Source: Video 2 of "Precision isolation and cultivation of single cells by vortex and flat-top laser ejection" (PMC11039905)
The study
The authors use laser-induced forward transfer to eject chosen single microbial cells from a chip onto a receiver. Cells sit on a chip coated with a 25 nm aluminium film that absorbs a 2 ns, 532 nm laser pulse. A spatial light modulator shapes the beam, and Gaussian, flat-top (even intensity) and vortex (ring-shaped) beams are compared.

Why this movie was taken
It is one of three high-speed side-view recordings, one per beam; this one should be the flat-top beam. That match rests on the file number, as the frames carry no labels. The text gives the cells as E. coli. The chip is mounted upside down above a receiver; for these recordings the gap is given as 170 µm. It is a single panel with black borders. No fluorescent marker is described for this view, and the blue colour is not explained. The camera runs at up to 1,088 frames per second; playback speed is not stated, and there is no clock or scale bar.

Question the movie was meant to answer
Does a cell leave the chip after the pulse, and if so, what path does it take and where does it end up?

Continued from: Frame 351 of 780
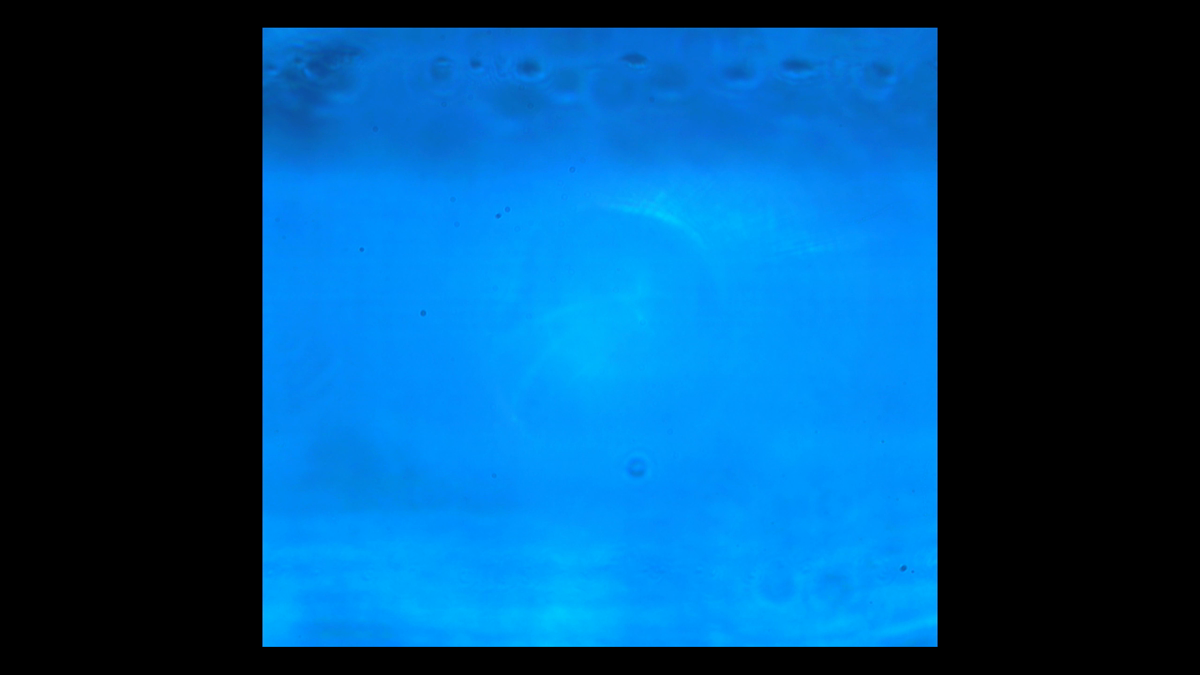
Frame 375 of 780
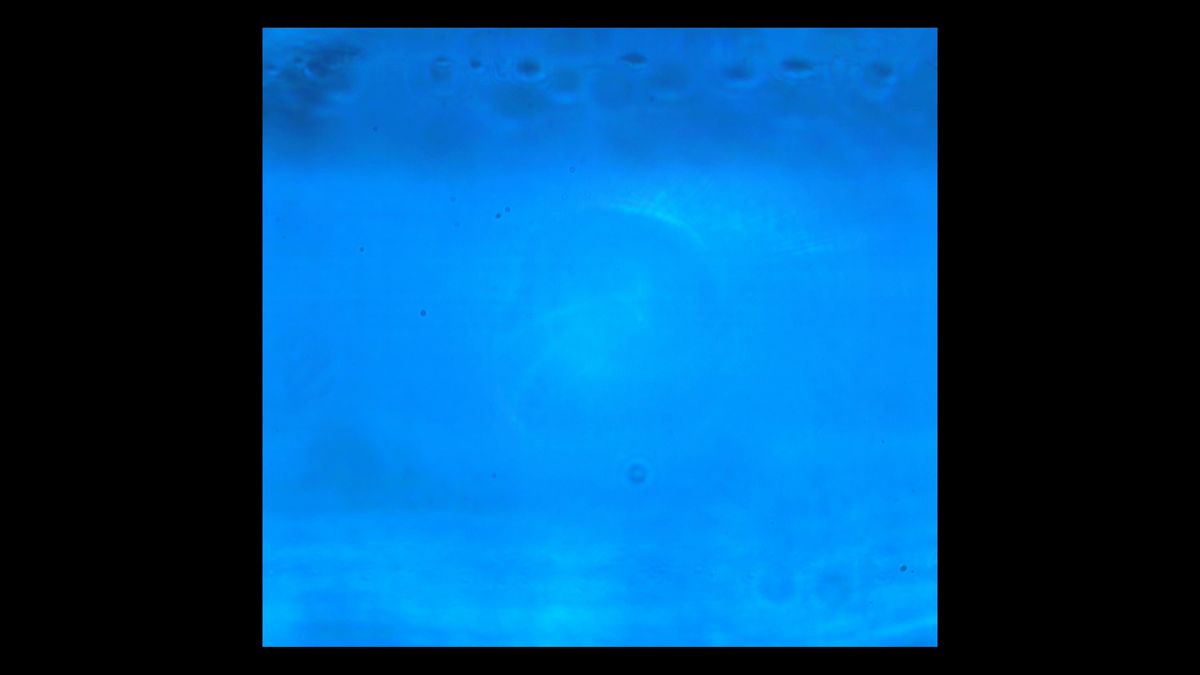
The ejected body is still settling under gravity balanced by drag, sinking without a visible pause or rebound. Between frames 351 and 375 it falls about 2 µm in at least 22 ms, at most about 90–95 µm/s on the same assumptions. That is close to the levelled-off 85 µm/s, differing by only about 0.2 µm of travel, within the error of locating so blurred a body. The interval therefore neither shows renewed acceleration nor overturns the steady pace.

Its sideways shift is about 0.2 µm, so there is no sign of a strong current across this view. Its ring is slightly more even, with a fainter outer halo, suggesting another small change in depth or orientation.

About 30 µm apparently remains. At that height, a nearby surface should slow a particle about 2 µm wide by only a few per cent, too little to detect here. It has not landed, and its chip neighbours stay attached.

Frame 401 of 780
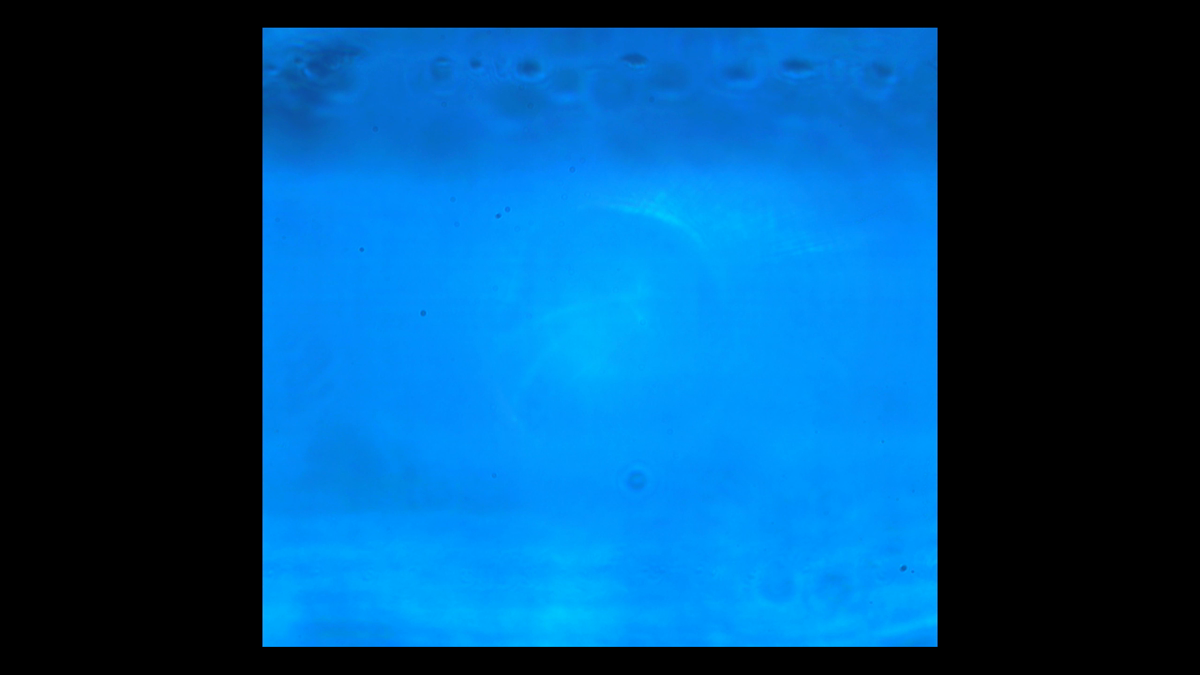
The ejected body is still settling with gravity balanced by drag, at nearly the same speed. Between frames 375 and 401 it sinks a little over 2 µm in at least 24 ms, up to about 90–100 µm/s on the same assumptions, close to the 85 µm/s plateau. A steady speed argues against much ongoing mass loss, though a small change would be hidden.

Its sideways shift is about 0.3 µm, so no current across this view is needed. Its bright centre dims and the outer halo widens, again suggesting a small change in depth or orientation, which this view cannot separate.

About 28 µm remains on this scale. It has not landed, and its chip neighbours stay attached.

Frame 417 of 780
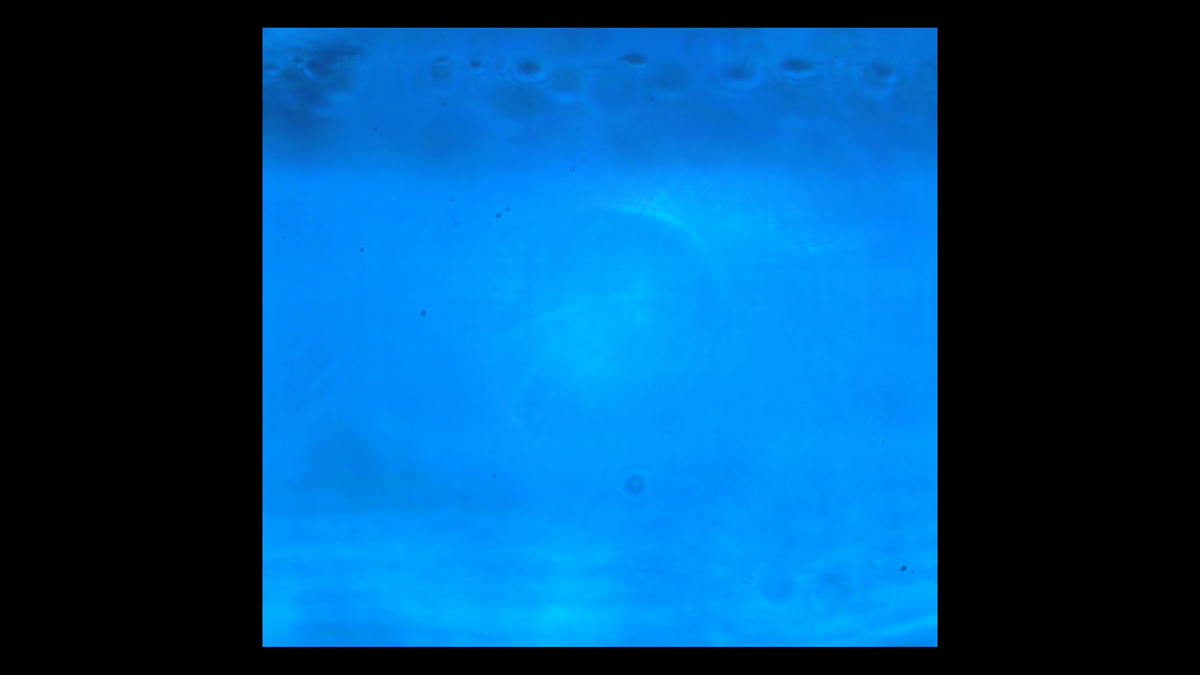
The ejected body is still settling under gravity balanced by drag, at the plateau pace. Between frames 401 and 417 it sinks about 1.3 µm in at least 15 ms, up to roughly 90 µm/s, with a sideways shift of about 0.3 µm. Random motion and small air movements can supply such differences.

The steady pace is informative: a body that had picked up charge as it tore off the film might be pulled faster as it nears the surface, but no such acceleration is evident, so any electrostatic attraction is probably still weak compared with the body's weight. About 27 µm remains on this scale, so it may yet be too far for attraction to show.

A very faint patch has come into view far below the body, almost in line with it, though too dim here to interpret. The halo has tightened around a darker core, another small change in depth or orientation. The body has not landed, and its chip neighbours stay attached.

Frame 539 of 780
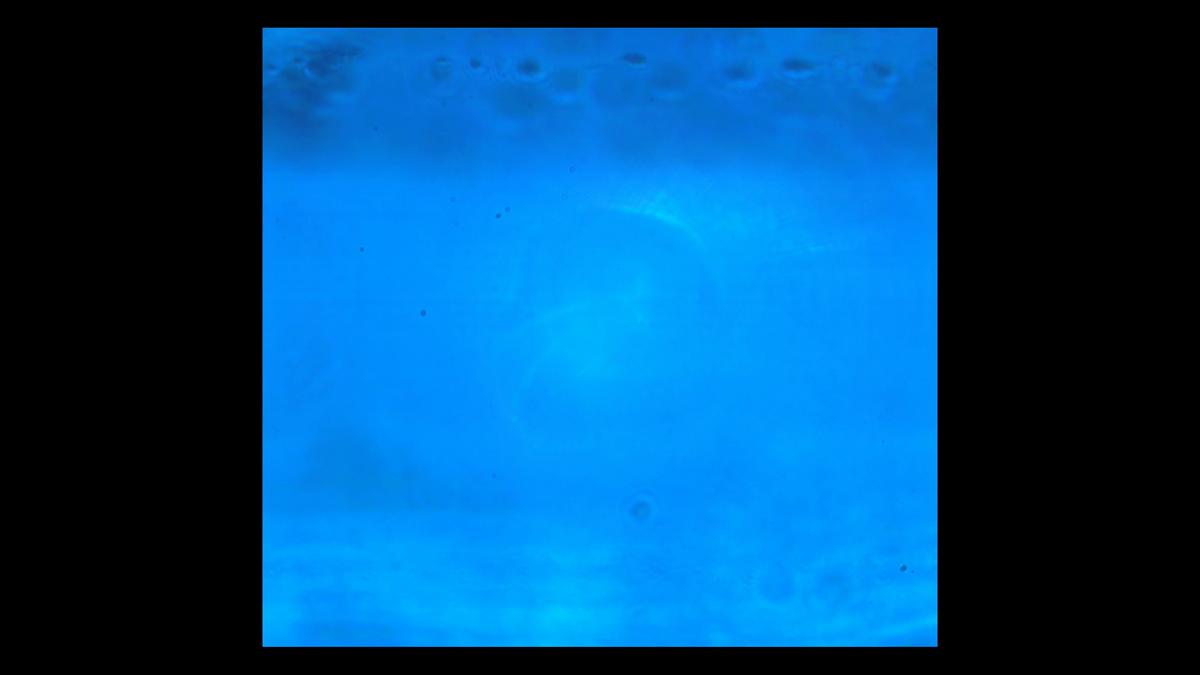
The ejected body has come level with the blurred edge that looked like the receiver, still settling under gravity balanced by drag, but the landing surface is lower. Between frames 417 and 539 it sinks about 9 µm in at least 112 ms, up to roughly 80 µm/s, matching the plateau.

The faint patch beneath it rises through this interval by as much as the body falls, keeping the midpoint between them fixed. That is how a reflection in a smooth receiver behaves, so the surface probably lies at that midpoint, about 18 µm below the body. The blurred edge would then be an out-of-focus rim of the receiver.

A rigid surface should markedly slow a body only within about its own diameter, because air must be squeezed out from beneath, and adhesion needs contact. Neither is visible or expected yet. The body drifted sideways by about 2 µm, through random motion or a weak current. Its core is paler with a wider halo, probably from a shift in depth. Its chip neighbours stay attached.

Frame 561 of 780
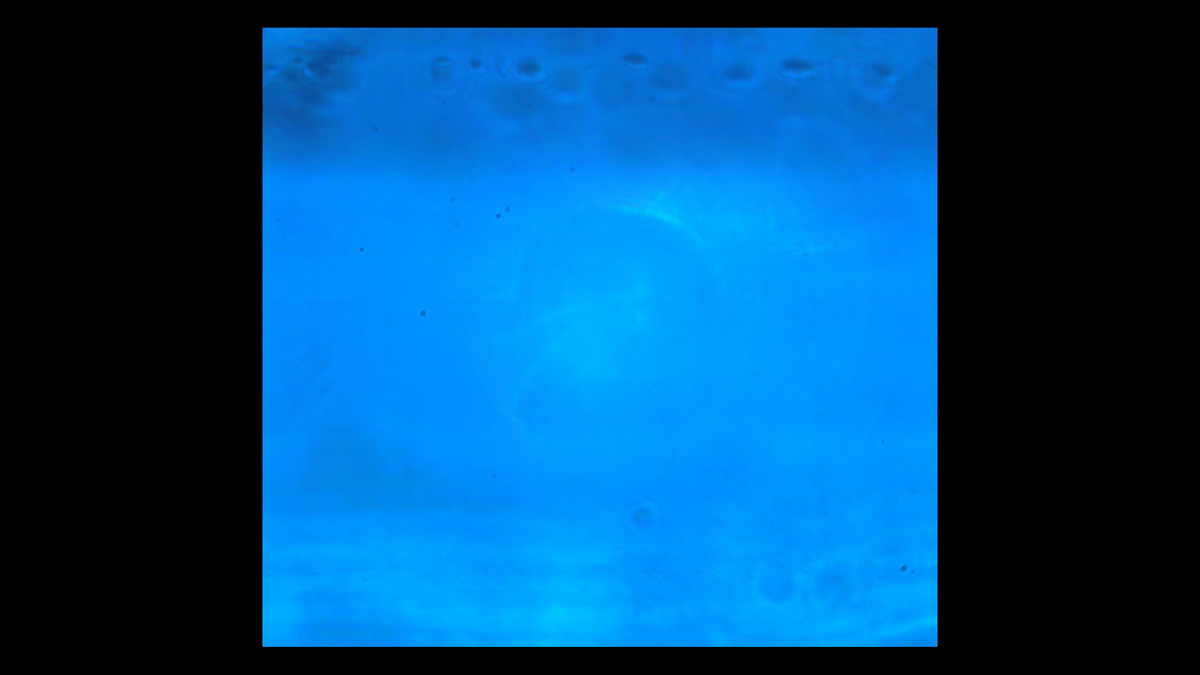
The ejected body passes the blurred edge without being caught, settling with its weight balanced by air drag. Between frames 539 and 561 it sinks about 2.1 µm in at least 20 ms, up to roughly 105 µm/s. That is close to the 85 µm/s plateau over so short a distance, and its sideways shift is about 0.6 µm.

A bacterium touching a dry solid would normally be held at once by van der Waals and capillary forces, and trapped air would slow it first. Neither is seen, which confirms that the edge is not the landing surface. The faint patch below keeps rising as the body falls, so a reflecting receiver about 16 µm beneath it remains the better reading. Its chip neighbours stay attached.

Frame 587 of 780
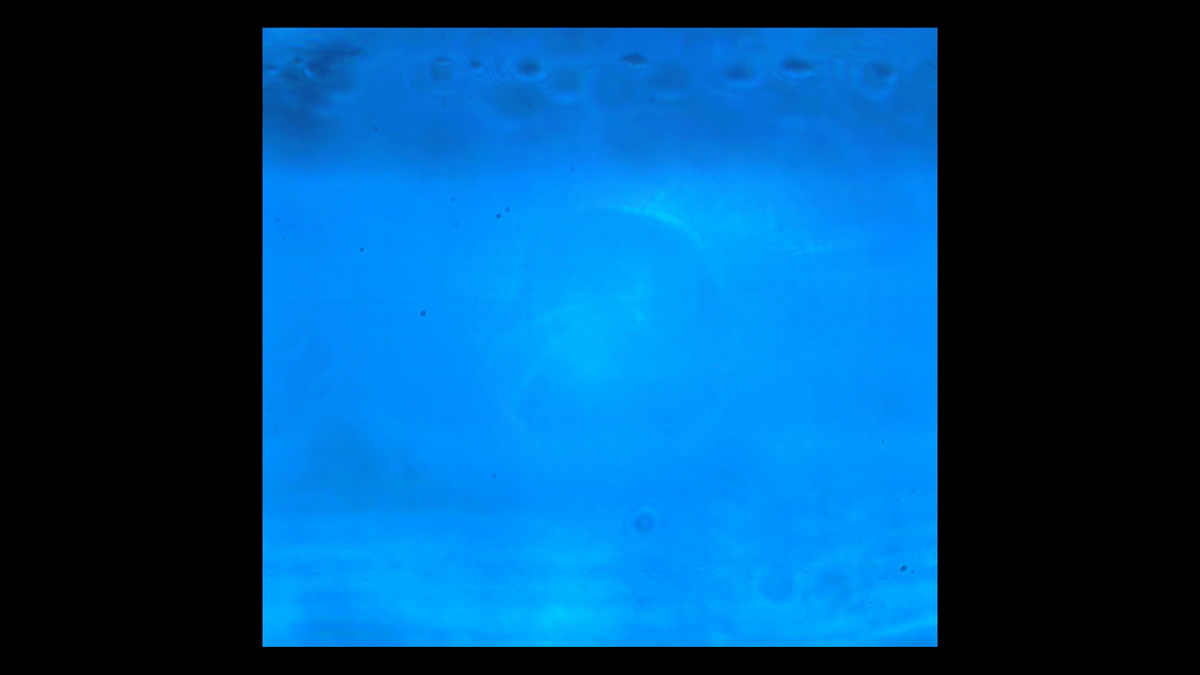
The ejected body is still settling with its weight balanced by air drag, now clear of the blurred receiver edge. Between frames 561 and 587 it sinks steadily by about 2 µm in at least 24 ms, up to roughly 85 µm/s, with a sideways shift of about 0.4 µm. That matches the plateau.

If the camera looks slightly down on the receiver, its surface would extend below its far rim, which explains why the body can pass that edge unhindered. The reflection continues to climb toward the body, placing the surface about 14 µm below it, still several times the diameter inferred from its fall. Air resistance from the surface should be slight at that height.

Two blurred round bodies lower down stay still. They might be cells or debris already on the receiver, or dirt in the optics. The chip neighbours stay attached.

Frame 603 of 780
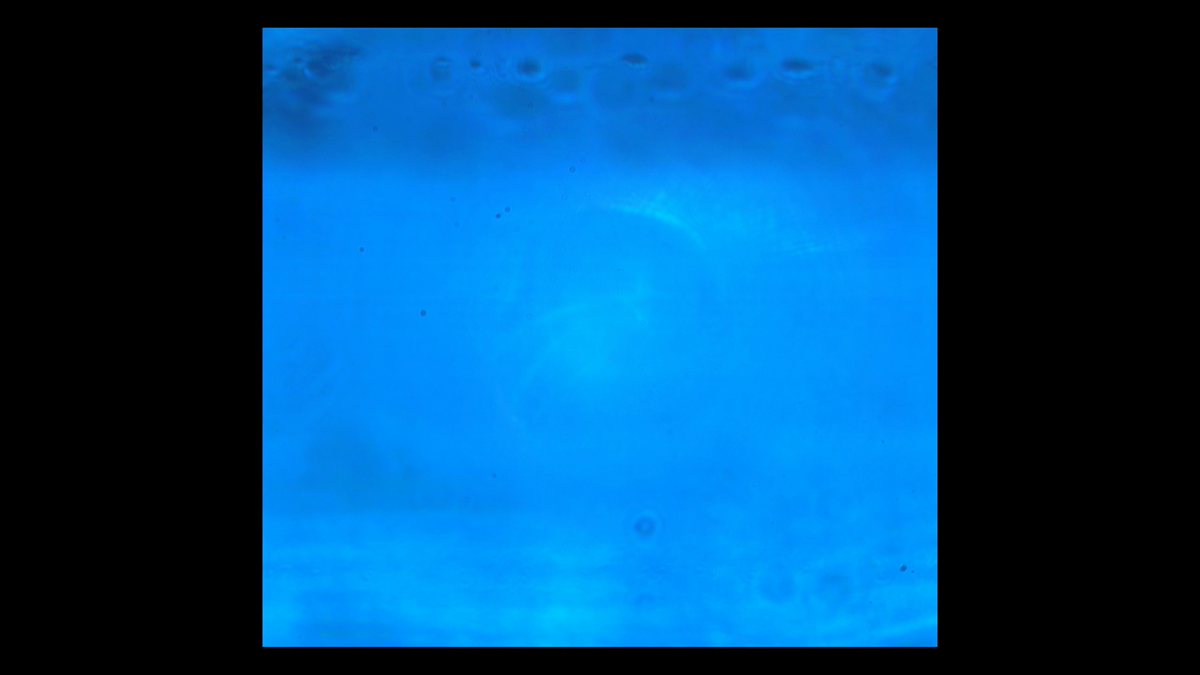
The ejected body is still settling with its weight balanced by air drag, and the receiver has not yet caught it. Between frames 587 and 603 it sinks about 1.3 µm in at least 15 ms, up to roughly 85–100 µm/s, so its pace still fits the plateau. Its sideways shift is only about 0.2 µm, and its ring has become darker and crisper, probably through a small change in depth or orientation.

The patch beneath, almost directly in line with the body, continues to mirror its movement and now shows an arc like the upper edge of the body's own ring. That favours a reflection in a smooth receiver over debris and puts the landing surface about halfway between them, about 12 µm below the body. On this scale the plateau speed suits a water-density body about 1.6 µm across in still air, near a single E. coli. The chip neighbours stay attached.

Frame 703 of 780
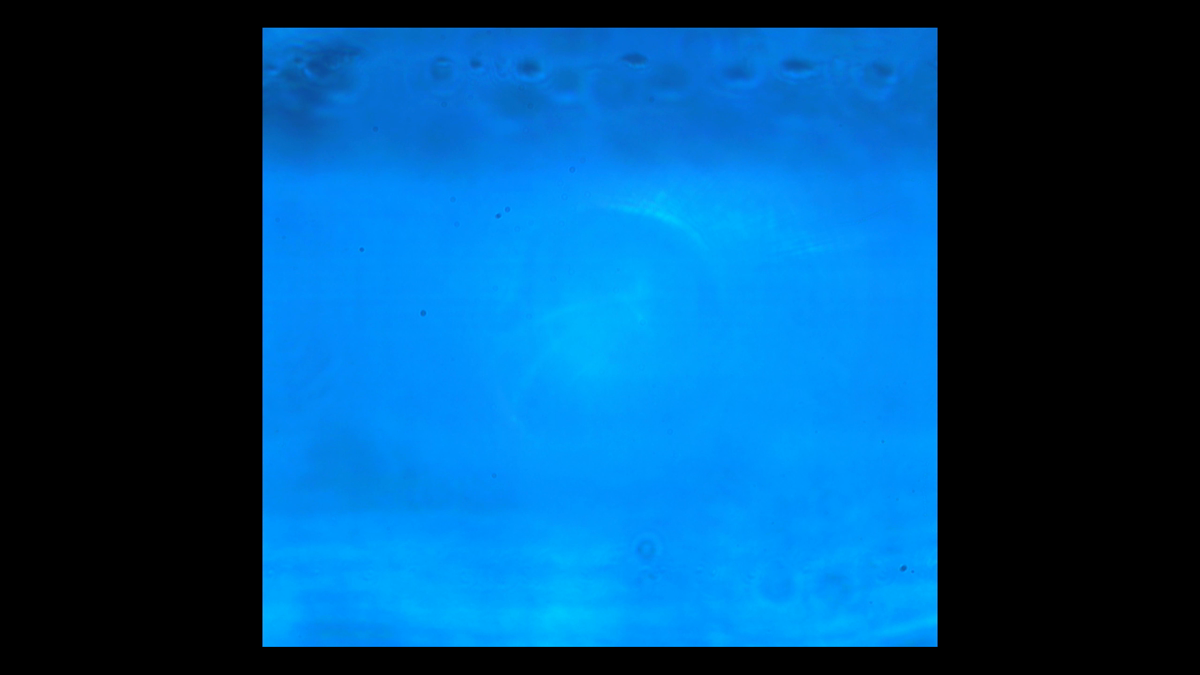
The ejected body is still settling through air and is probably only a few body diameters above the receiver. It sinks nearly 8 µm between frames 603 and 703, in at least 92 ms, up to about 85 µm/s, matching the plateau. The patch beneath now appears higher by about as much as the body fell, leaving their midpoint fixed, as a reflection requires.

About 4.6 µm then remains between the body's centre and the surface. From frame 679 onward the fall seems slower, perhaps as air is squeezed against the surface, but that effect should still be modest, and overlap with the reflection makes the body's position less certain. Contact and capture are not yet visible; the chip neighbours stay attached.

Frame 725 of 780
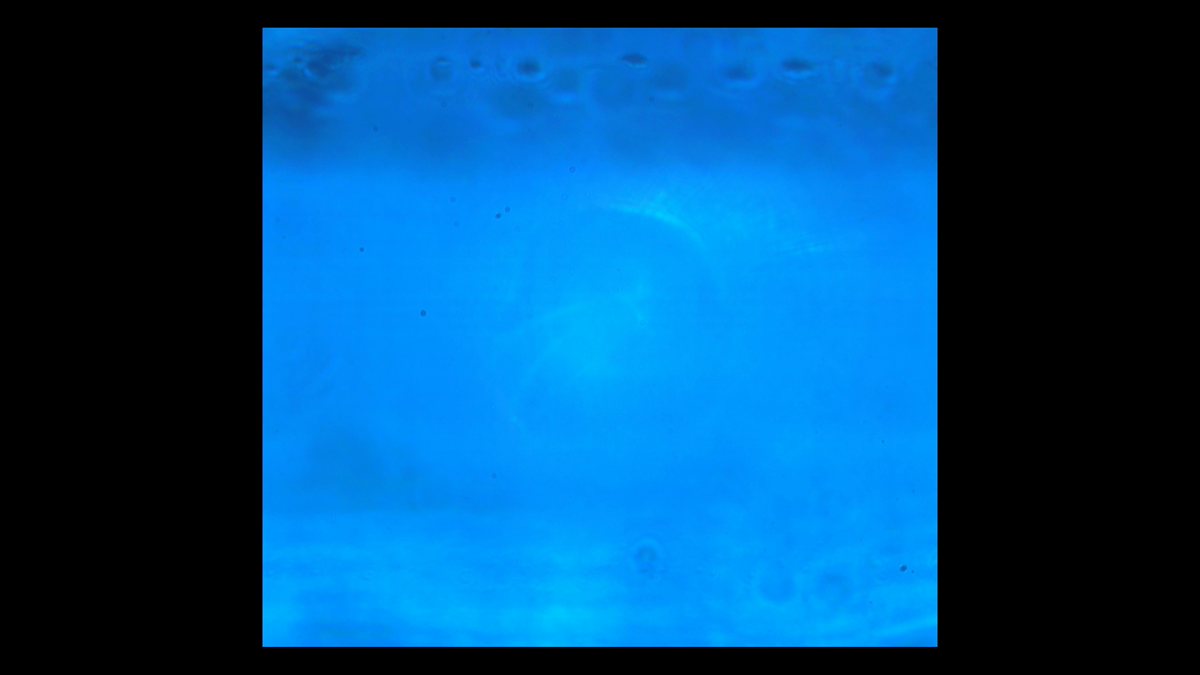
The ejected body is still settling through air and is closing on its apparent reflection, but the receiver has not visibly caught it. It sinks roughly 2 µm between frames 703 and 725, in at least 20 ms, or up to about 95–120 µm/s, with almost no sideways shift. Its outline now overlaps the reflection, which blurs its exact position, so this is not a reliable speeding up over the 85 µm/s plateau; the slowing I suggested from frame 679 has at least not persisted.

The patch beneath again rises as the body falls and now merges with the body's outer rings, further supporting a reflecting receiver. Just under 3 µm probably separates the body's centre from that surface. Air squeezed beneath a body about 1.6 µm wide should slow it by roughly a quarter here, and a larger one more, which measuring error could hide. Surface adhesion should act only at near-contact. Its chip neighbours stay attached.

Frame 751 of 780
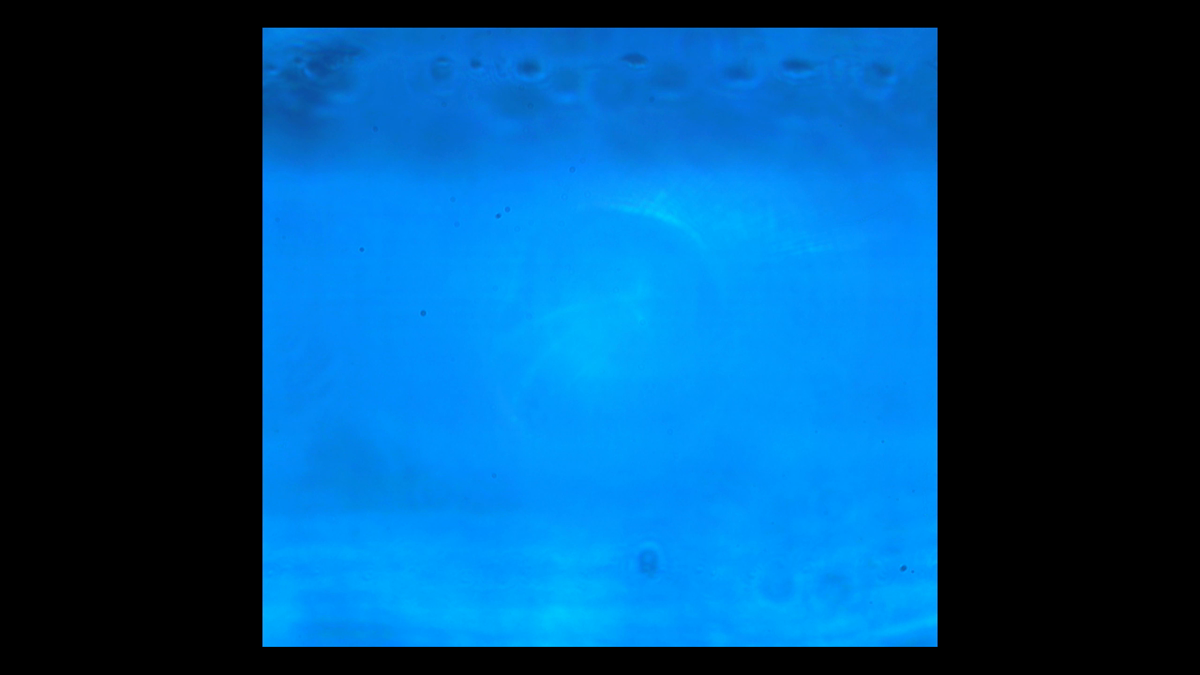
The ejected body is now at, or within about a body diameter of, the receiver surface, with air drag and perhaps first contact about to end its fall. Between frames 725 and 751 it sinks nearly 2 µm in at least 24 ms, up to about 80 µm/s, with a sideways shift of about half a micrometre. The plateau pace would give about 2 µm, so slowing by squeezed air is not yet clear.

The body and the patch beneath it have closed into one darker, upright, two-lobed shape, centred near the fixed midpoint. This strongly supports a reflecting receiver: the body is meeting its own image, so the tall outline should not be read as an elongated or dividing E. coli. The upper edge is still creeping down at frame 751, so there is no lasting stop and capture is not shown. Nothing here reports viability, and its chip neighbours stay attached.

